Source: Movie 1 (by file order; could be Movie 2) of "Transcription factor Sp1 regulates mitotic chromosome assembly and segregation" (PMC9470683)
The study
The authors use human hTERT RPE-1 cells in which Sp1 carries an auxin-inducible degron (mAID-Sp1), so that adding auxin rapidly degrades Sp1 shortly before division. They test whether Sp1 has a role during mitosis itself.

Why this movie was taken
It is one of a pair, control and auxin-treated, made to follow mitotic progression in live cells. The cells also express H2B-mCherry, which labels chromatin, shown here in greyscale in a single panel. Treatment began 2 h before imaging. Images were taken every 3 min with a 20× objective at 37 °C. The printed clock is h:min, from -00:09 to 01:12; zero is entry into mitosis. No scale bar is stated for the movie.

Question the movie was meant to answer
How do the chromosomes of this cell behave through mitosis, and how long does each stage take?

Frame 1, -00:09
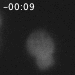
This human RPE-1 cell is still in late G2 or earliest prophase, with its replicated DNA held in a nucleus. H2B-mCherry is built into nucleosomes, so its signal follows chromatin and brightens locally as chromatin compacts. Here it is dim and nearly even, with no threads or separate chromosomes, so condensation is not yet evident, although a 20× image could hide its first steps. The smooth outline suggests that the nuclear envelope is still intact, but the envelope itself is unlabelled. A smaller lobe joins the main nuclear mass; it could be part of a lobed nucleus or a neighbouring nucleus overlapping it, and later frames may tell.

In a normal division, Cdk1–cyclin B drives condensation and envelope breakdown, spindle microtubules capture kinetochores and align the chromosomes, and the checkpoint delays anaphase until all are attached. APC/C then triggers cohesin cleavage, the sisters separate, and chromatin decondenses in two daughters.

Sp1 is best known as an interphase transcription factor. Degrading it through its degron just before division asks whether mitosis itself needs it, with alignment, segregation and stage timing as the readouts. Sp1 is not visible here, and the treatment is uncertain, so this frame cannot say whether it is present.

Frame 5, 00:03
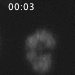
The cell has entered prometaphase, with its chromosomes now surrounding a clear centre instead of filling a nucleus. Chromatin stayed nearly even through -00:06. By -00:03 a shallow notch had formed on one side, and by 00:00 H2B-mCherry was slightly mottled, the first hint of condensation. The big change took only the next 3 min: chromatin became clumpy and opened into a C, its gap on the notched side. Such a fast rearrangement implies that the nuclear envelope has broken down, probably between 00:00 and 00:03.

In other work on RPE-1 cells, early prometaphase chromosomes form a ring around the nascent spindle, which exposes kinetochores to microtubules and speeds capture. The clear centre is probably that spindle, and the notch may be where a centrosome and its microtubules indented the envelope; neither is labelled. A departing nucleolus could add to the clearing, but hardly explains the open side.

The smaller lobe has joined the same C, favouring one lobed nucleus over an overlapping neighbour.

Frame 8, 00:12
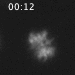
The cell is still in prometaphase, drawing its chromosomes inward but not yet forming a plate. By 00:06 the C had contracted, losing about a third of its area in 3 min and taking in the former lower lobe, which further supports a single nucleus. By 00:09 its opening had narrowed and finger-like chromosome arms pointed outward. That fits kinetochores held toward the spindle while chromokinesins push the arms out, though neither is labelled. The fast early contraction may have another source: in RPE-1 and other cells, an actomyosin network left on the envelope remnants contracts just after breakdown and gathers the chromosomes (PMC13258745).

The sharpest change in arrangement came between 00:09 and 00:12, when the C gave way to a ragged mass with chromatin across its centre. Chromosomes are probably moving into the spindle as they gain attachments from both poles, but the spindle tilting or turning could also hide the hollow. The two bright clumps remain joined and irregular, so this is not anaphase.

H2B-mCherry has brightened steadily while its total stayed nearly constant, so the same chromatin is packed into less area. With alignment incomplete, the checkpoint is presumably still active.

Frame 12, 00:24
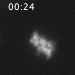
The cell has gathered its chromosomes into a rough plate and is in late prometaphase or early metaphase. Most of the change was quick: between 00:12 and 00:15 the ragged mass became an elongated band, and by 00:18 it was narrower and brighter. This is congression, in which sister kinetochores gain attachments to opposite poles and motors and microtubule dynamics bring the pairs to the spindle equator. The spindle axis therefore probably runs across the band's short dimension.

From 00:18 to 00:24 the cell tightened the plate no further. Its edges and ends kept changing, with chromatin projecting from them, which fits chromosome arms, oscillating chromosomes or a few late aligners; a tilting plate could look similar.

At 00:24 the band is slightly broader and has small dark spots, but no continuous gap divides it lengthwise, so anaphase is not evident. The checkpoint may still be active, or may just have been satisfied; H2B-mCherry cannot tell. Reaching a plate took about 15–18 min from mitotic entry.

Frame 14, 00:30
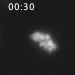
The cell is still holding its chromosomes at the spindle equator, with no sign of sister separation 30 min after mitotic entry. H2B-mCherry remains one joined band, so cohesin presumably still links the sisters. The band has now lasted 12-15 min, which makes this a sustained late prometaphase or metaphase rather than a brief pause.

Within the band, chromatin keeps moving. The flared ends seen at 00:24 have drawn in, leaving a smoother, slightly bent plate. By 00:27 a clump stood out from one flank and a smaller one from the other; both remain as bumps at 00:30, the first projecting less. These could be chromosomes oscillating or still settling as kinetochore microtubules grow and shrink, or just arms and a tilting plate.

If a few attachments are still immature, the checkpoint would keep APC/C-Cdc20 inhibited, which could explain the wait. In other work, unperturbed RPE-1 cells often reach anaphase in about 20-30 min, so this timing alone does not show a Sp1-related delay.

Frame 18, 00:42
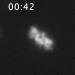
The cell is still holding anaphase back at 42 min: its chromosomes remain one joined band, now 24-27 min after the plate first formed. On the flank that carried the smaller of the two earlier clumps, the chromatin now looks more like a real chromosome or arm than an effect of plate tilt. By 00:36 a small piece stood out there, almost separate from the plate; it was only faint at 00:39, and a bump lies against about the same part of the plate at 00:42. A chromosome with immature or unstable kinetochore attachments could behave this way and keep the checkpoint active, although a long arm pushed outward by chromokinesins could look the same.

Between 00:36 and 00:39 the plate also turned by nearly 20°, then swung about halfway back. The spindle probably rotated, perhaps as cortical dynein pulled on astral microtubules, but whole-cell rotation is possible.

This mitosis is now longer than usual: control RPE-1 cells in one study averaged 25 min from rounding to segregation, and more than 40 min counted as delayed (PMC7072206). One cell of uncertain treatment, under repeated illumination, cannot tie the delay to Sp1.

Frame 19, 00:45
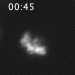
The cell still has not separated its sisters 45 min after mitotic entry, but its plate has bent sharply. H2B-mCherry remains one connected mass, now a shallow V, with no second set of chromatin facing it. Its total signal is unchanged from 00:42, so half of the chromatin has probably not slipped out of focus, and sister cohesion probably still holds.

A thin, finger-like piece of chromatin now projects into the hollow of the V, from about the same flank as the earlier bump. Its shape favours a chromosome arm or a poorly aligned chromosome over mere plate tilt. If its kinetochores are not stably attached, it could help keep the checkpoint active; an outward-pushed arm need not.

The whole mass, finger included, also moved by about a third of the plate's length, roughly along the presumed spindle axis. The edge of a neighbouring nucleus did not shift with it, which argues against stage drift. The spindle may have been pulled off centre by cortical dynein, the plate may have shifted within the spindle, or the cell may have moved. Uneven forces along the plate, or tilt, could explain the bend.

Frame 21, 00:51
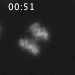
The cell has entered anaphase: between 00:48 and 00:51 its single plate split into two chromatin masses. APC/C-Cdc20 has presumably become active, letting separase cleave cohesin so that kinetochore microtubules pull the sisters apart (anaphase A) while the spindle may also lengthen (anaphase B); without pole markers, the two cannot be told apart. The masses lie roughly parallel and moved apart across the plate's short dimension, confirming the presumed spindle axis. Each is dimmer than the plate, as expected if the chromatin has been shared out.

The split looks lopsided: one set stayed almost where the plate had been, while its sister travelled about half a plate length, back toward the side the plate left at 00:45. Either the plate sat off centre in the spindle, or the whole spindle moved back as the sisters parted. In HeLa cells, plates usually recentre before anaphase (PMC4536468).

At 00:48 the plate was still one band, nearly straight again, with the finger reduced to a faint bulge. This argues against anaphase at 00:45, and late alignment may have satisfied the checkpoint. The plate stage thus lasted about 30–36 min.

Faint chromatin remains between the sets. It could be trailing arms, a lagging chromosome, a thin bridge or blur; one frame cannot establish missegregation.

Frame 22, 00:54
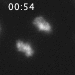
The cell is now well into anaphase, pulling its two chromatid sets apart quickly: their centres are about 1.7 times as far apart as 3 min ago, and both sets have moved outward. The distance now exceeds the length of either set, so spindle elongation (anaphase B) is probably adding to poleward movement along shortening kinetochore microtubules, though unlabelled poles prevent proof.

The faint chromatin between the sets has cleared. That favours trailing arms or blur over a persistent lagging chromosome or thick bridge; ultrafine or out-of-focus threads could still escape H2B-mCherry at 20×. The late-aligning chromatin has therefore left no visible segregation error.

Both sets are slightly shorter, with sharper edges and brighter signal. Trailing arms drawing in, or better focus, could explain this. Further compaction is less certain: some live imaging of other cells reports it in late anaphase, but electron microscopy of RPE-1 cells found chromosome volume flat into early anaphase and larger afterward (PMC11346515). Since neither set gained DNA, sharing alone cannot explain their dimness at 00:51. Decondensation is not yet evident, and cytokinesis cannot be judged.

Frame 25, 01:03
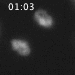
The cell is leaving mitosis: its two chromatin sets are beginning to become daughter nuclei, so it is now entering telophase. Separation has slowed sharply. The distance between the sets grew only just over 20% in 9 min, against about 70% in the previous 3 min, so chromosome-to-pole movement is probably largely over. Late spindle elongation or daughters moving apart could explain the rest.

Both sets stayed compact and bright at 00:57, dimmed slightly by 01:00, and between 01:00 and 01:03 dimmed by a further 15% or so while spreading by about a tenth. One also became visibly smoother; the other is still uneven. This fits the first stage of decondensation as Cdk1 activity falls and phosphatases reverse mitotic phosphorylation, with nuclear envelopes probably reforming; defocus or rotation could contribute. The uneven set has a small dark spot toward one end on its poleward side, perhaps a gap left by the spindle pole or an early nucleolus.

Visible decondensation thus came about 9–15 min after anaphase onset. No lagging chromosome, bridge or micronucleus is visible, further supporting clean segregation despite the long metaphase. Cytokinesis remains invisible without a membrane marker.

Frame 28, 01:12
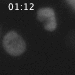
The daughters are rebuilding interphase-like nuclei, 21-24 min after anaphase onset. The largest step came by 01:06, when both dimmed by about a third and rounded up. In one, chromatin has since spread into a smooth oval, roughly double its 01:03 area, while H2B-mCherry has dimmed by about half; its total is nearly unchanged, so the same DNA is spread more thinly. Decondensation and import through re-formed nuclear pores probably drive the swelling, with cell flattening contributing.

Its sister also dims and enlarges, but unevenly: at 01:06 the end that carried the dark spot was dimmer than the rest, by 01:09 a dim hollow had formed, and it is now a notch facing the other daughter. Microtubules or a centrosome may indent this nucleus, or it may be folding. The notch need not have grown from the dark spot, which lay more poleward, unless the nucleus turned; so it does not settle whether that spot was a nucleolus. Both lobes remain joined, and no micronucleus or bridge is visible.

Separation grew by another 20% or so, about as fast as in the previous 9 min, and the gap between the nuclei widened too. The daughters are probably spreading and moving apart. Overall, alignment took 15-18 min, the plate lasted 30-36 min, and anaphase began 48-51 min after entry; segregation looks clean, but one cell of uncertain treatment cannot reveal Sp1's role.

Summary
This human RPE-1 cell completed one division, and H2B-mCherry reported its chromatin throughout. The nucleus began smooth and lobed (-00:09) and showed slight mottling at 00:00. By 00:03 the chromosomes had condensed into an open C around a clear centre, so the nuclear envelope had presumably broken down. They collapsed inward and formed a rough plate at 00:15–00:18, as expected when kinetochores attach to opposite spindle poles. The plate then persisted to 00:48, with chromatin shifting along its flanks and the whole plate turning and bending. Presumably the spindle checkpoint restrained APC/C for much of this time.

Between 00:48 and 00:51 the sisters separated, as expected once separase cleaves cohesin; one set moved much farther than the other. They moved apart fast until 00:54, then slowly and steadily to the end. Chromatin was beginning to decondense by 01:03, probably as Cdk1 activity fell, with the largest dimming and spreading by 01:06. By 01:12 two dim, smooth daughter nuclei had formed, one oval and one notched. Kinetochores, spindle, envelope and Sp1 were all unlabelled, so these mechanisms come from other work.

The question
The movie answers the question clearly for stage order and approximate timing in this cell, at 3 min resolution. Entry to a rough plate took 15–18 min (00:03–00:18), the plate lasted 30–36 min (00:15–00:48), and anaphase began 48–51 min after entry (00:48, 00:51). Decondensation was first clear 12–15 min after anaphase onset (01:03). This is slow for RPE-1: one study's controls averaged 25 min from rounding to segregation (PMC7072206). Late alignment was imperfect, notably at 00:36–00:45, but segregation looked clean at 00:54 and 01:12, without a visible bridge, laggard or micronucleus. Small errors could escape a 20× objective.

Whether Sp1 affects mitosis is not answered. In the companion movie, the cell does not separate its sisters until about 02:09–02:12 and its chromatin masses then come together again. This cell is therefore the faster and cleaner of the pair, which fits the control, but neither movie names its treatment and each shows one cell.

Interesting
1. The plate persisted while chromatin projected from one flank (00:36–00:45), and anaphase followed its near disappearance at 00:48. One unstable attachment may have prolonged checkpoint signalling. Moderate confidence in the timing, low in the cause. Test: image labelled kinetochores, Mad2 and microtubules at higher resolution, and inhibit Mps1 to see whether anaphase advances.

2. The daughters rebuilt nuclei differently: one swelled into an oval, while the other formed a deep notch facing its sister (01:09–01:12). Microtubules may block envelope spreading there, or the chromosomes may have been unevenly packed. Confident in the shape, unsure of the cause or persistence. Test: label lamin, centrosomes and microtubules, follow the nuclei longer, and ask whether the mother's lobed nucleus predicts such daughters.

3. The plate rotated by nearly 20° and partly returned (00:36–00:42), then jumped by a third of its length (00:45). At anaphase one set stayed near the shifted plate while its sister moved back the other way (00:51). Cortical dynein may have been repositioning the spindle, or the plate may have sat off centre within it. Confident in the movement, since a neighbouring nucleus did not shift with it, but unsure of the cause. Test: track spindle poles and cell cortex, with and without dynein or LGN depletion.

